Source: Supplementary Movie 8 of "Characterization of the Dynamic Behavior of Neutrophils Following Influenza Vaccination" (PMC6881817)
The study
The authors use intravital two-photon microscopy of the popliteal lymph node in living mice, with cell tracking and motility measures, to describe what neutrophils do before and after footpad injection of UV-inactivated influenza virus.

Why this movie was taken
It is the homeostasis (no vaccine) reference for the vaccinated movies. Neutrophils from a CK6/ECFP donor mouse (light blue) were transferred into a recipient. Green is fluorescein-dextran given intravenously, marking the vascular network; red is CD169-PE antibody, marking macrophages; blue is second harmonic generation from the collagen scaffold. Neutrophils and collagen signal are both bluish. The first frame is a merge of the colours; the last shows only a blue channel, labelled "Ch3=blue only neutrophils". Clock printed as h:mm:ss, from 0:01:00 in the first frame to 0:32:43 in the last; whether it restarts between the views is not stated. The methods give a 20 s sampling interval for homeostatic recordings. Scale bar 100 µm.

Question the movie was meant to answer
Without vaccination, where are neutrophils in the lymph node, and how do they move, if at all?

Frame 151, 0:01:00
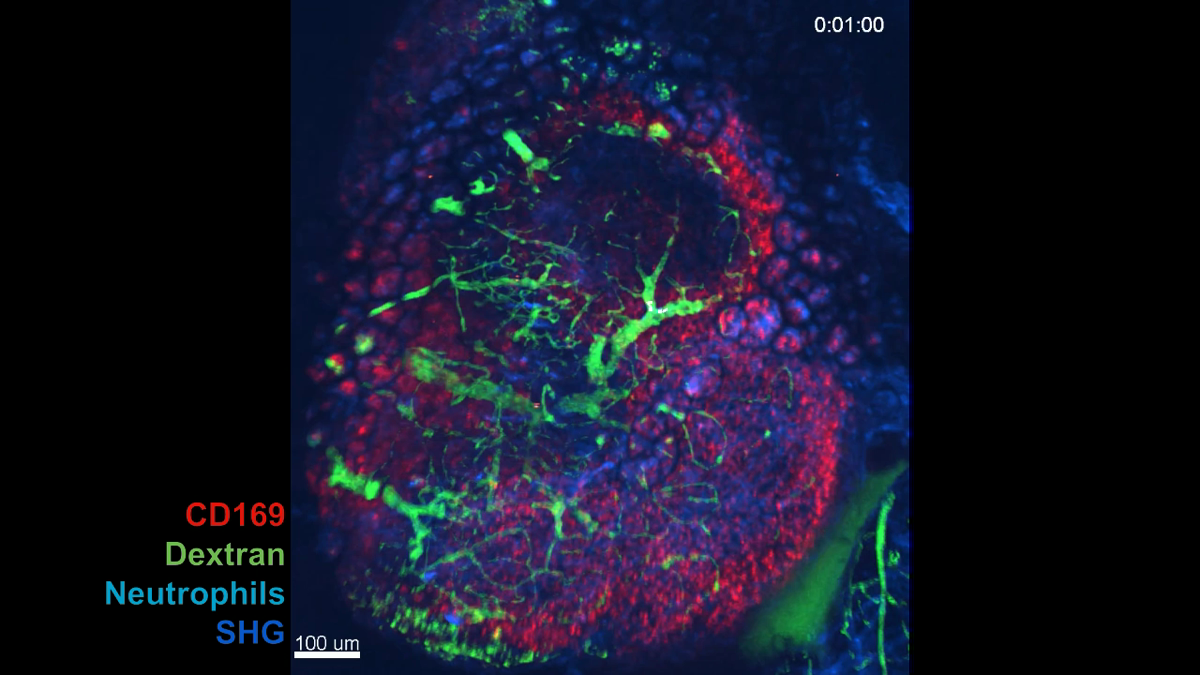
The popliteal lymph node filters lymph draining from the footpad, while its own blood supply brings in circulating leukocytes. CD169 antibody marks macrophages that line the sinuses and capture particles, including virus; here they form a dense band under the node's outer edge and an arc around a CD169-poor region, probably a B-cell follicle. Intravenous dextran fills branched trunks that taper into fine capillary loops, so the node is perfused and its vessels largely hold the tracer. The broad external band is much dimmer than even the thin vessel beside it, although a blood vessel that wide should fill at least as brightly; a lymph-filled space or tissue fluid is as likely, and one frame can't decide. The rounded bodies about 40 µm across along the margin are too large for leukocytes and are most likely fat cells of the surrounding tissue.

Neutrophils normally circulate in blood and, in other work, are few but present in resting nodes, where they lie mostly outside the vessels (PMC6754587), and they rise after infection or vaccination. This unvaccinated node therefore sets the baseline for where transferred neutrophils sit and whether they crawl, adhere or pass by in blood. At this moment no obvious neutrophil accumulation stands out. A few patches in the tissue could be neutrophils or collagen, and bright specks at a vessel branch might be cells within it or signal overlap. Movement cannot yet be judged.

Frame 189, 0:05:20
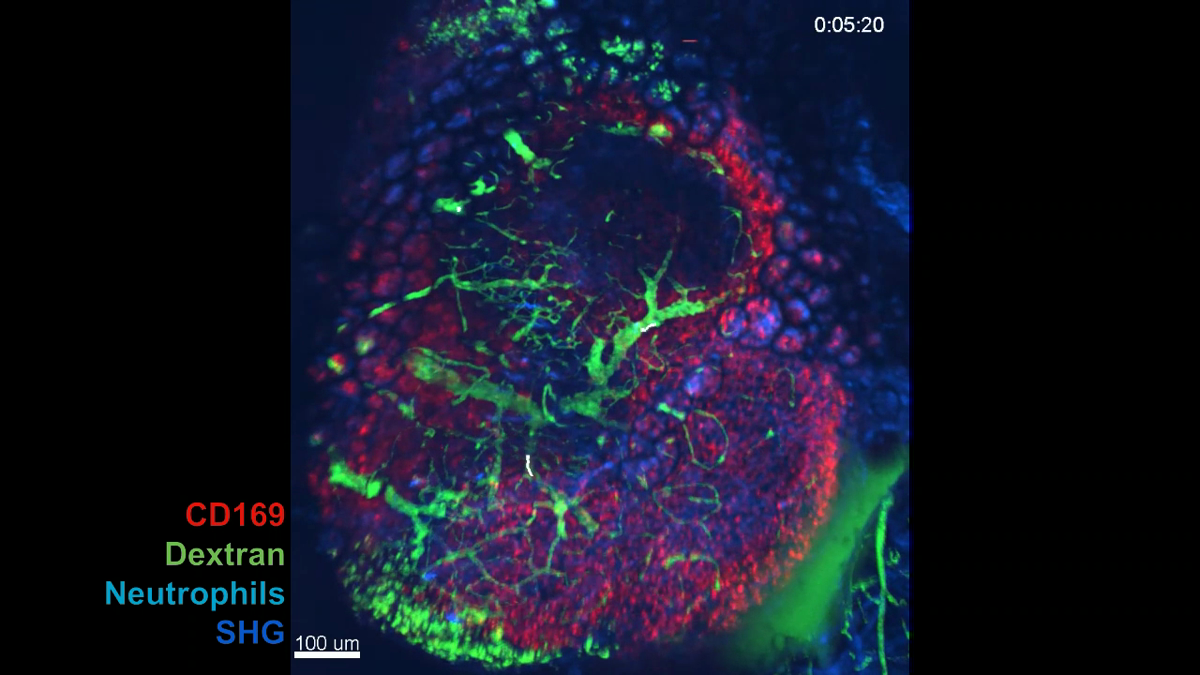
A few neutrophils are probably creeping within or along the node's blood vessels, while most of the tissue stays put. The white marks lengthen and shift like software tracks, so the specks I read earlier as possible cells or signal overlap are better taken as tracking lines. At the main branch point they move onto the neighbouring trunk over about four minutes, spanning only tens of micrometres. A second track appears late near a star-shaped vessel junction and reaches roughly 30 µm. That pace fits crawling on endothelium rather than free flow, which would carry a cell out of view between 20 s samples. Projection could still place a cell outside the vessel, and the neutrophils themselves are hard to see here.

The CD169 macrophage band and main vessels keep their layout. Dextran rises by more than half along the lower margin and in the external band, and also gains at the upper margin, while the blood vessels dim slightly. A shift of focus would not brighten only these places, so tracer is probably leaving the blood and collecting in fluid or cells at the node's edge. The external band rises fastest, as expected if it receives leaked tracer rather than blood.

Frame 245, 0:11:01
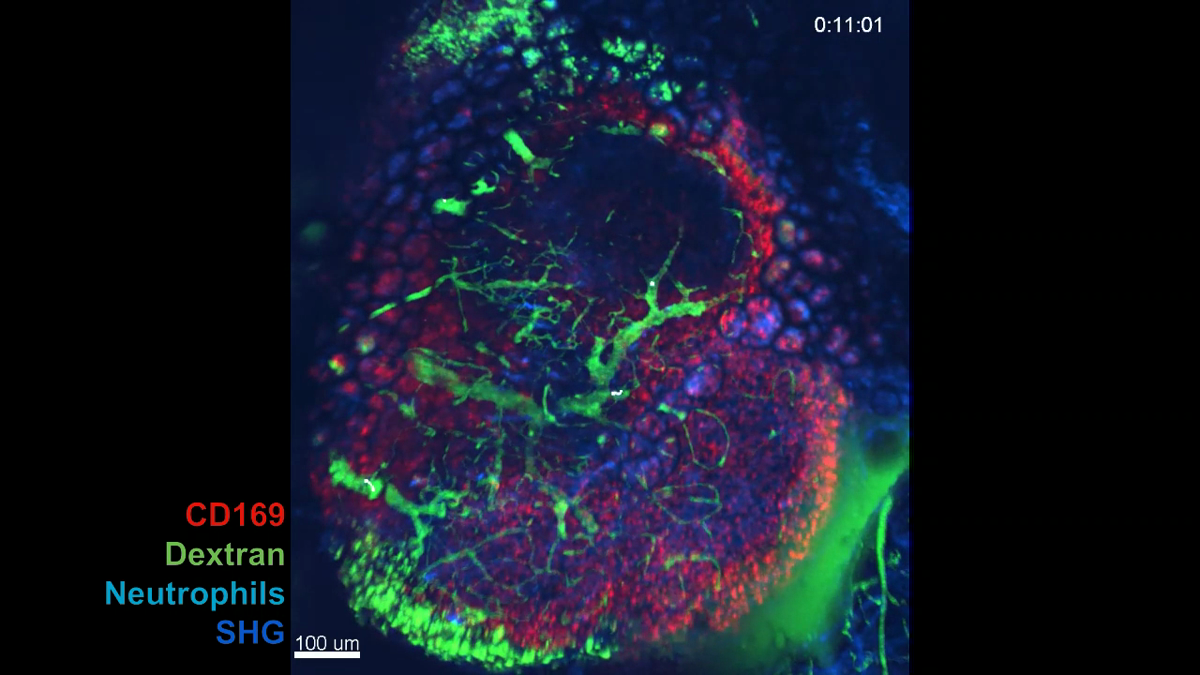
Neutrophils begin to collect at the main trunk, just inward of its branch point, instead of only passing by. About three cell bodies lie on it at the start of this interval and about six or seven by 0:08:00–0:09:00, although only some carry tracks; the trunk's first track ends at about 0:06:20 while bodies remain. Around 0:10:00–0:11:00 one or two sit at or just beyond the edge of the dextran-filled lumen, which could be the start of exit through the wall.

Elsewhere cells keep crawling along vessels. The star-junction cell follows a dim vessel away from the junction at about 13 µm per minute until about 0:10:00. The lower-left cell moves along its vessel toward the node's edge, roughly 40 µm in five minutes. Two more tracks appear by 0:10:21: one stays put on a side branch, suggesting adhesion, while the other, below the main trunk, covers roughly 15 µm in a minute. None strays visibly into the follicle.

Dextran rises along the lower margin and spreads from the external band toward the node, overlapping the CD169 band, while blood vessels do not brighten. Leaked tracer reaching the sinus explains this better than focal drift. Overlap alone does not show macrophage uptake.

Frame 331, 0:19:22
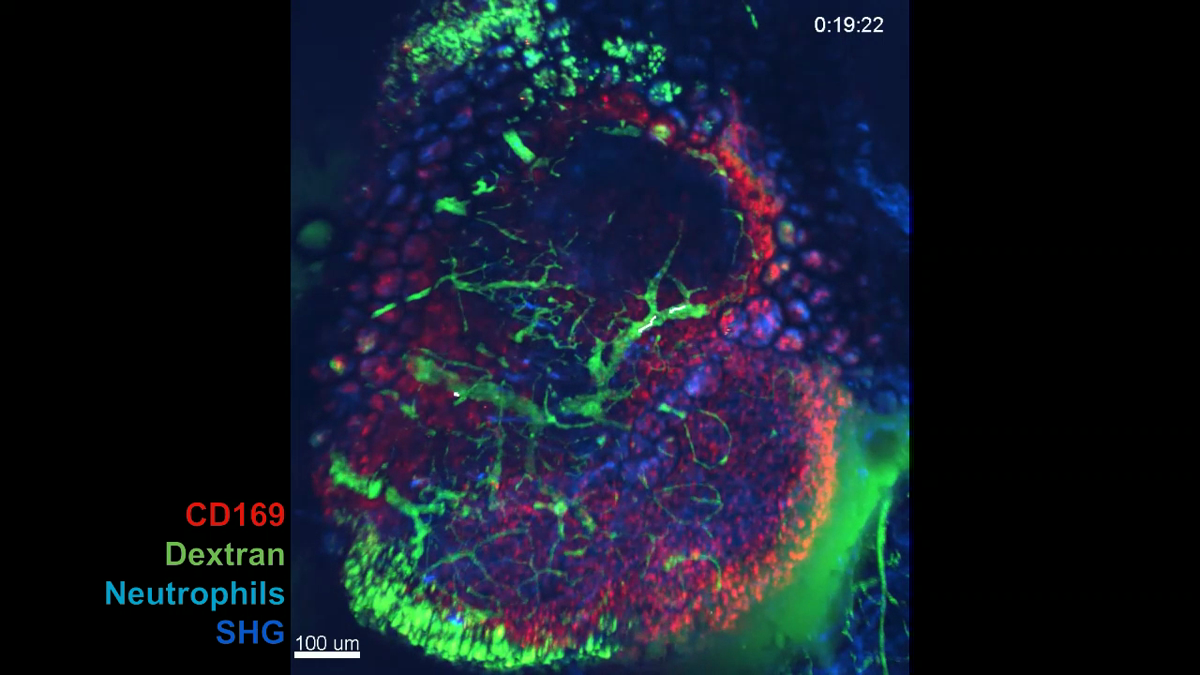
Neutrophils now gather in a loose group beside the main trunk, outside its dextran-filled lumen, so they have probably left the blood there. About one body lay beyond the lumen at 0:11:00; four to six do by 0:14:00–0:19:00, roughly 10–20 µm from its edge, next to others still over the vessel. Because the view sums the imaged depth, a cell over the trunk could lie above or below it, but a cell beside it is not in that lumen. It may be in the venule's thick wall or the sheath around it: in other work, lymphocytes entering nodes crawl in a narrow space around high endothelial venules and leave at shared hot spots (PMC9715433). The actual wall crossing is not resolved.

Tracked cells supply this place from the side branches. The cell I read as held on a side branch moves down it, covering about 60–70 µm to the trunk by 0:13:21. Two more follow by 0:18:02 and continue inward at roughly 14–16 µm per minute. Movement from small vessels into a larger one suggests a venule, though flow direction isn't visible. Another cell on the dim vessel shifts only about 30 µm in nearly five minutes.

Dextran at the lower margin nearly levels off, while the external band's inner face still fills.

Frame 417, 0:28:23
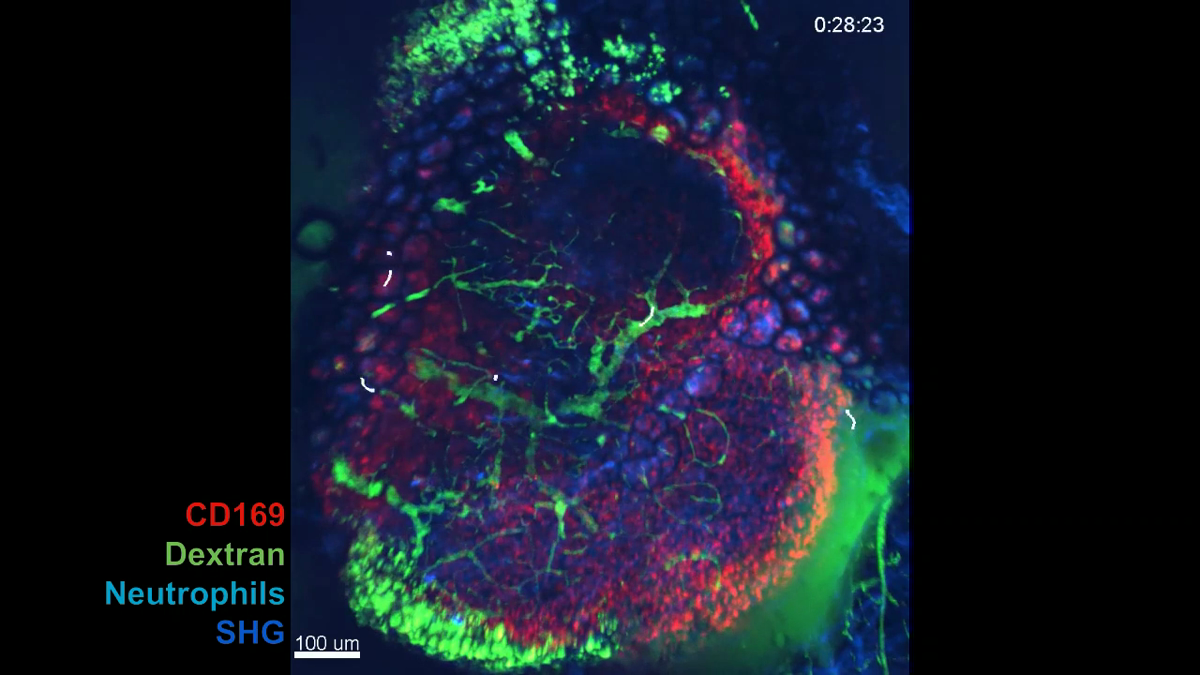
Neutrophils now crawl in several places outside the blood vessels: beside the trunk, among the fat cells and along the external band. From about 0:22:42, three tracks enter among the fat cells at the node's left margin and move inward. Two pass on either side of one rounded body, and another covers roughly 80 µm in five minutes before turning along the edge. These bending paths suggest crawling through tissue between fat cells, though capillaries too thin or dim to see could guide them. At the inner side of the external dextran band, a cell travels up along the node at about 11 µm per minute, probably in lymph or the connective tissue of the capsule. Further untracked bodies shift in the connective tissue between this band and the thin vessel beside it.

At the trunk, the earlier tracks end by 0:22:42, but the group of cell bodies beside it remains, varying between about two and four off the lumen. Another cell descends the side branch at about 14 µm per minute and joins the trunk, so the site is still being supplied. A new cell drifts to the dim vessel's edge, but projection prevents calling this exit from blood. There is no visible entry into the follicle.

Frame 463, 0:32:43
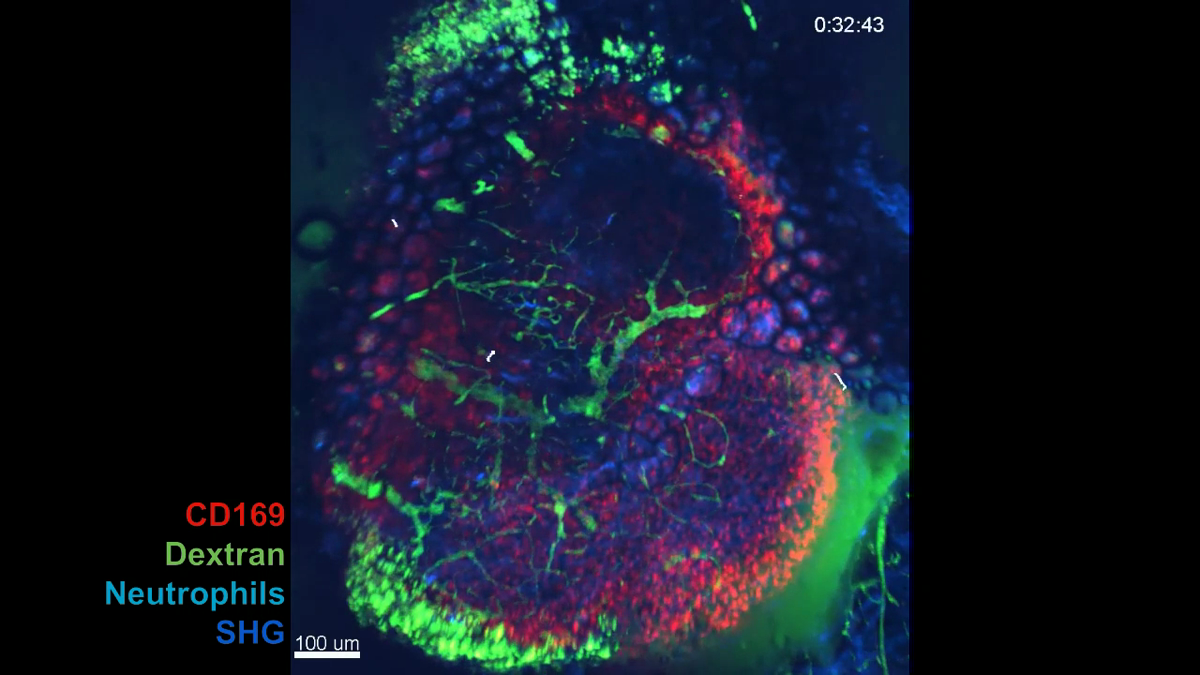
The tracked cell leaves the trunk, but the neutrophils beside it stay, so the resting node keeps a small perivascular group while others crawl elsewhere in tissue. The track on the trunk is gone by 0:29:43 and no new one replaces it. About four to six dimmer bodies nevertheless remain beside the lumen, up to about 30 µm from its edge. That spread suggests slow dispersal from the vessel, though some dimming could mean cells are moving deeper. The cell at the dim vessel's edge moves roughly 30 µm away, at about 8 µm per minute, into tissue without visible dextran. This strengthens the case for interstitial crawling, though we did not see it cross the vessel wall.

At the external dextran band, another cell travels about 60 µm along the node's edge to where the CD169 band meets the fat, perhaps following the capsule or sinus. Among the left fat cells, a neutrophil moves along the margin rather than inward and slows after the first minute or two. An untracked body appears lower on that margin by about 0:30:00 and then shifts along it, so it is probably another neutrophil. No dense swarm forms anywhere.

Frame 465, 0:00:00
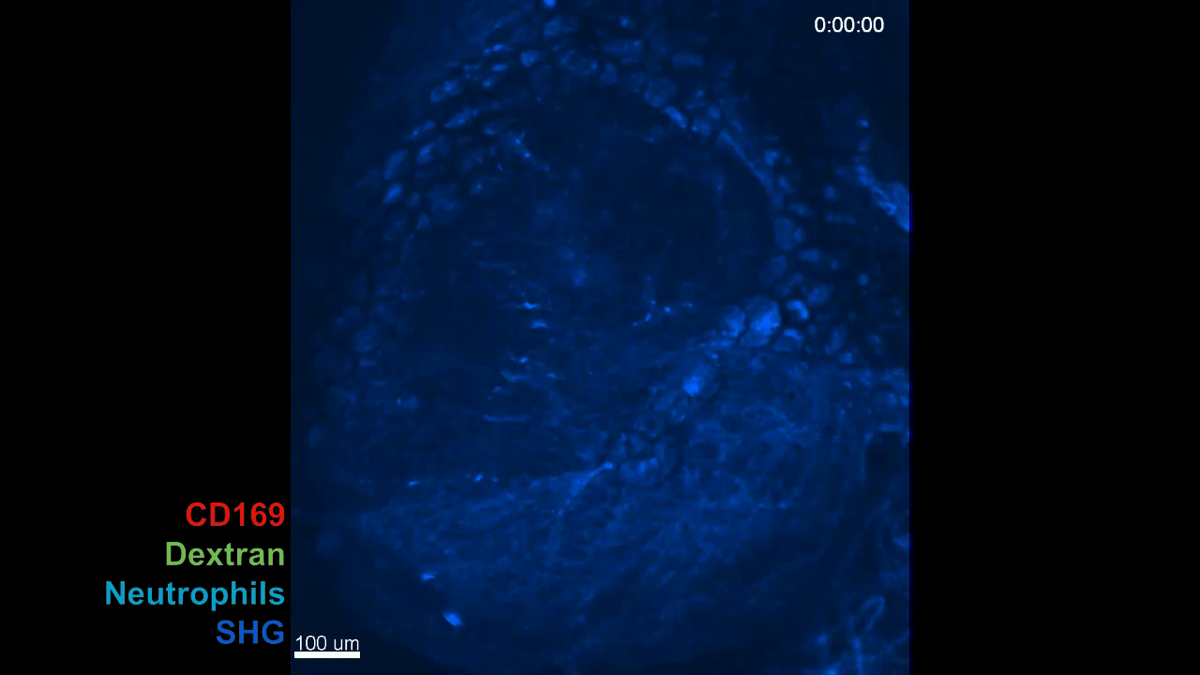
The node has not changed state here: the clock returns to zero, so the same resting tissue is being replayed from the start with only the channel shared by ECFP neutrophils and collagen. Without CD169 and dextran, small bright bodies stand out along positions where vessels lay in the merge: at the main trunk's side branches, in the central capillary network and along the upper vessel. That fits scattered neutrophils in or beside vessels at baseline, although one frame can't separate them from perivascular collagen. Two compact bodies near the lower margin are also good candidates.

The follicle is nearly empty of bright cell-like bodies. Collagen probably forms the thin line at the upper-right edge and the fibrous mesh over the lower node. Fat cells also glow, probably by autofluorescence, and a row of them dips into the node, perhaps marking a cleft between lobes. On the left margin, the place where an untracked body appeared late in the merge holds only weak signal now, so that body was not a permanent glowing fat cell and remains a good neutrophil candidate.

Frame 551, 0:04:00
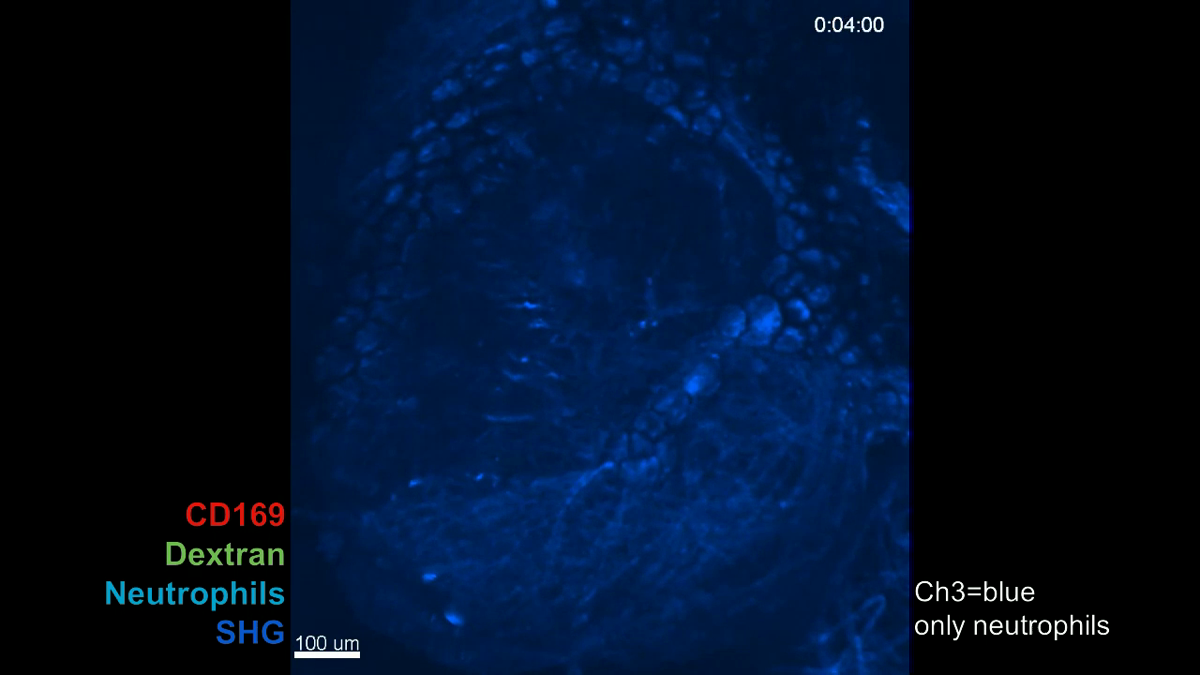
Most neutrophil candidates hold their places over these four minutes, while those at the main trunk's branch point crawl onto the trunk. The bodies in the central capillary network and the two compact ones near the lower margin stay essentially put, which fits firmly adherent or resting neutrophils. Fixed collagen remains possible for the central streaks, since this channel shows both.

At the trunk's side branches, the bright bodies draw together at the confluence by 0:01:00 and then move inward as a small group of about three. The leading ones shift from sample to sample without a break, at roughly 10 µm per minute from 0:01:00 to 0:04:00. They follow the merge's tracks at the same clock times, so real cells lie under those marks. Staying close together while crawling suggests a shared route or a local adhesive stretch of endothelium.

The bodies along the upper vessel fade without an obvious route; they may have detached or left the imaged depth, but the left fat cells sharpen meanwhile, so focal drift could contribute. The follicle gains no clear neutrophils.

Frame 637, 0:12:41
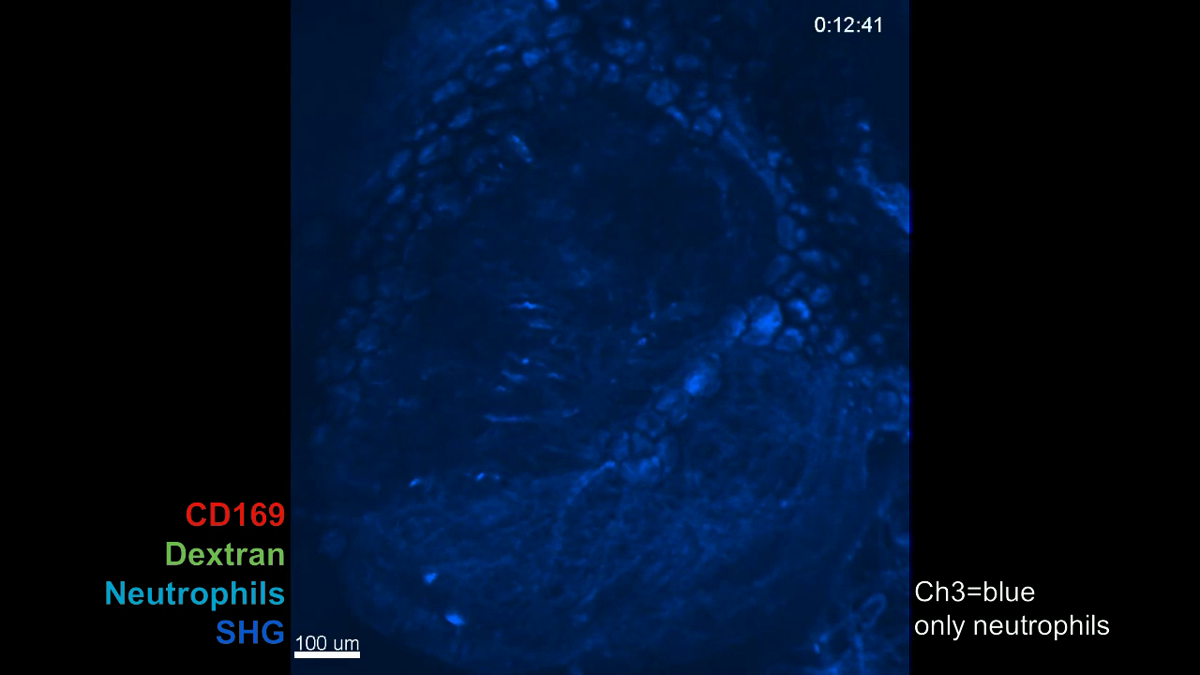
Neutrophils build up at the trunk venule and start to lie outside its lumen. About three bodies at the branch point become six or seven by 0:08:00–0:09:41, supplied from the side branches. They do not then disperse: as bodies over the vessel become fewer from 0:11:00, others appear along its lower edge, and by 0:12:41 about three or four, including a bright elongated one, sit beyond where dextran filled the lumen in the merge. My "few at a time" count from tracks underestimated this. The shift from on the vessel to beside it fits crawling along the endothelium followed by exit at one favoured stretch of wall. Individuals can't be followed through the wall, and a little dextran-free vessel wall could hold some of them.

Other bodies show briefly along the lower-left vessel and near the external band, probably passing cells. The two compact bodies near the lower margin barely move, so sessile neutrophils remain likely. The central streaks are equally fixed, and some are too elongated for single round cells, which strengthens the collagen reading. A streak of about 50 µm among the upper-left fat cells flashes on and off exactly along a dextran-filled vessel, so it is probably cells passing in blood. The follicle stays empty.

